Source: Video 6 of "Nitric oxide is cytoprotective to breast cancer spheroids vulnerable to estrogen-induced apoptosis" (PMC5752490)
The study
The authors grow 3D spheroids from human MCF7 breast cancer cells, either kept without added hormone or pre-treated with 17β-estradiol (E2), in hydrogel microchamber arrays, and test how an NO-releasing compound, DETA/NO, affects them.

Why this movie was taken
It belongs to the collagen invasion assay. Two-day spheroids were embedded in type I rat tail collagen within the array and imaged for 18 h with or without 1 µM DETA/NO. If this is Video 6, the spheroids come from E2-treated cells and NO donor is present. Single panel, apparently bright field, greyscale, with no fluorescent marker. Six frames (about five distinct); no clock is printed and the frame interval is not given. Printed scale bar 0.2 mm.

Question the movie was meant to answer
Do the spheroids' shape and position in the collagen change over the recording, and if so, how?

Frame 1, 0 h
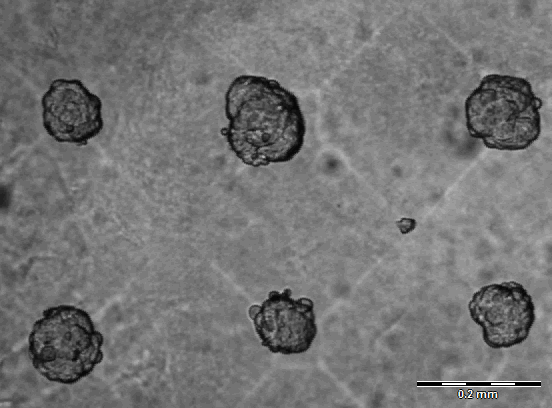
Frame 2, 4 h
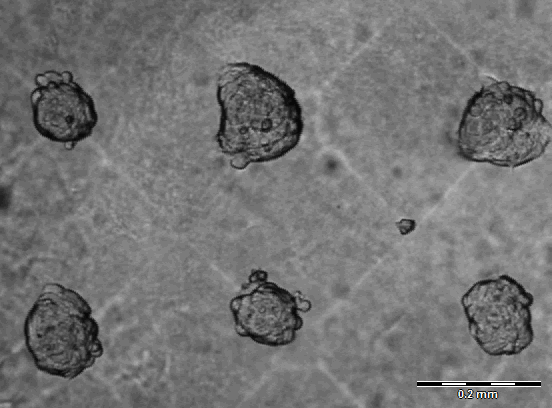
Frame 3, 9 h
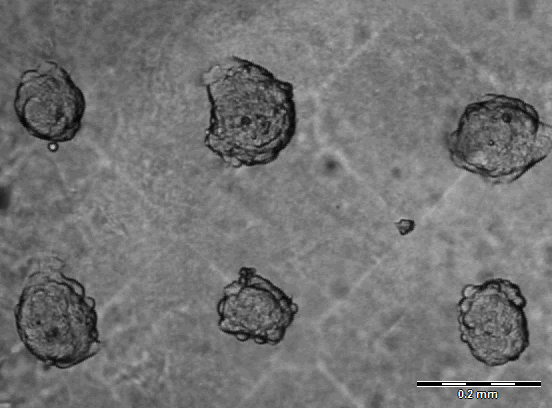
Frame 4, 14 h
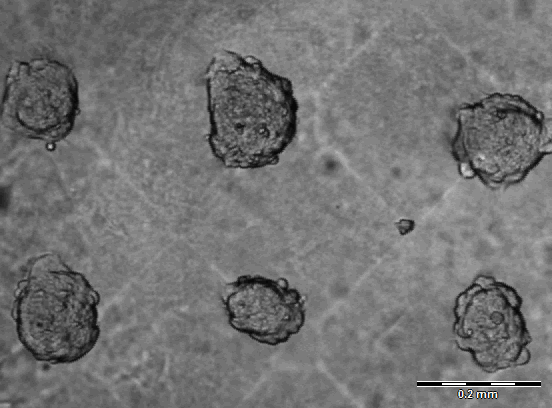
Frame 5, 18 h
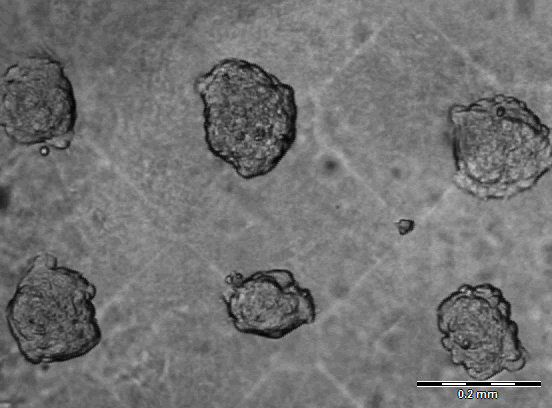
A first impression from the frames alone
A spheroid reverses direction and shows front-rear organisation as a single cohesive unit. Seen: after moving left until about 9 h, this spheroid moves right. Fine hair-like spikes stand on its left, trailing side at 14 h and 18 h, and a pointed flap has formed on its right side by 18 h. Known: retraction fibres trail and broad protrusions lead in migrating cells and groups. Inference: the whole spheroid may switch its front and rear, which would be collective migration without strand invasion. The inner granular body also moves right, so the new flap does not account for all of the shift. Few frames and one spheroid limit confidence.

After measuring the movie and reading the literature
One tumour spheroid turns back in collagen
One of six breast cancer cell clusters in a collagen gel moved about 47 µm left and then about 22 µm back to the right, but whether the whole cluster has a front and a rear that swap could not be tested with five images.

What is untested comes first. Whether this spheroid has a front and rear that switch needs dense imaging with actin or polarity labels, and none exists. The one available test, whether outline asymmetry predicts the next step, gave weak or no agreement: mean cosines 0.21, 0.03 and 0.29 in three movies. It is too coarse to decide.

What is seen: one of six spheroids turns back, once. Its drift-corrected centre moves about 47 µm left by 9 h and 22 µm right by 18 h; a second segmentation agrees (turn cosine -0.98). Background moves about 1 px and no neighbour takes a similar rightward step, so drift and bulk gel flow are excluded. The sixth frame is a copy.

From 9 to 14 h both edges and the outline-derived core shift right, a body displacement. From 14 to 18 h mainly the right edge advances. The granular interior itself could not be followed: its texture does not match between frames, although a debris particle does.

The spikes are real and favour the reader more than the eye alone suggests: dark ridges outside the outline are denser on the left than on the right or in empty gel at 14 h and 18 h. But the 18 h figure may include a detached cell clump, the 14 h excess shrinks at a looser threshold, and bright field cannot tell retraction fibres from collagen strands. Spicules also occur at several positions on spheroids in other movies. The pointed flap is seen only at 18 h, after most of the return.

Reversals with both steps above 8 µm occur in one of 12 turns here, two of eight in the untreated control (one spheroid, by lobe growth) and none of three in s011. Smaller sign changes are present and fit irregular motion.

The movie is Figure 9B, upper panel: E2-treated without NO, not Video 6. The authors compare only start and end centres and say these clusters 'did not move' (mean 43 µm). The target's net 41 µm fits; its summed steps are about 79 µm. Figure 10 concerns another condition.

The nearest opened paper shows cells reversing collectively within mammary organoid branches in collagen (PMC10903482). Left as new is a single whole-spheroid shift that turns back. Uneven spreading and withdrawal of a cohesive spheroid is my preferred reading, by inference (about 60%); tilt, chamber slope and true polarity switching remain open.

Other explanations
A. Supracellular front and rear that switch (reader): about 15%. For: left edge withdraws, spikes on that side exceed right side and gel, broad sheet on the right at 18 h. Against: 1 spheroid, 1 turn; asymmetry at 9 h does not point to the coming move (-0.18); pointed flap is late; no earlier rear spikes measured cleanly during the leftward phase (the 4 h right-side signal of 18.1% includes protruding cells or blebs). 
B. Tilt, rolling or focus change altering the projection: about 12%. For: long axis turns; attached clump shifts relative to the body. Best interior rotation 50–60° at 9–14 h has correlation only 0.47, so it is not evidence. Against: area steady, 4482→4525 px. 
C. Chamber geometry: chambers are described as pyramidal (supplement s005), so a sloped wall could turn movement: about 8%, untested. 
D. Gel recoil after an adhesion lets go: about 4%, untested. 
E. Stage drift or bulk flow: about 1%. Neighbours' x steps at 9–14 h are -14, 0, +3, -1 and -4 µm against +15. 
Spikes as collagen strands or filopodia cannot be excluded under any reading.

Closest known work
Nearest opened: PMC10903482 (passages read). Human mammary organoids in collagen show collective back-and-forth migration, 52 turnarounds in 8 branches, about 108 min apart, explained by jamming at branch tips. Same: cohesive mammary cells in collagen reversing direction. Differs: cells stream inside elongated branches; here the outline of a compact MCF7 spheroid shifts. Left as new: one instance of a whole-spheroid centre shift that turns back. 
PMC5382290 (passages read): border-cell clusters run by outward protrusion or rotate; in vivo. 
PMC12077783 (passages read): mostly simulation of persistent cluster motion. 
PMC10875056 (passages read): MCF7 spheroids in collagen or agarose; no reversal in passages read. 
PMC5752490 (opened): same field, end points only. 
Abstracts only: PMC4596573, PMC10760762. The search was limited.

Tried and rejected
Interior texture tracking (failed) and brightness core (unstable). First cohort segmentation cut several spheroids in the main movie and s010, so its figures are not used. Turns with a step under 8 µm were excluded from the counts; these include strong sign changes (main upper middle -0.97; s006 lower left -1.0; s011 lower middle -0.98), so small back-and-forth shifts are commoner than the strict count implies. s006 and s011 each had three spheroids or frames limiting the count: s006 has four distinct frames, and three spheroids of s011 leave or merge. Drift, duplicate frame and bulk flow do not explain the turn.

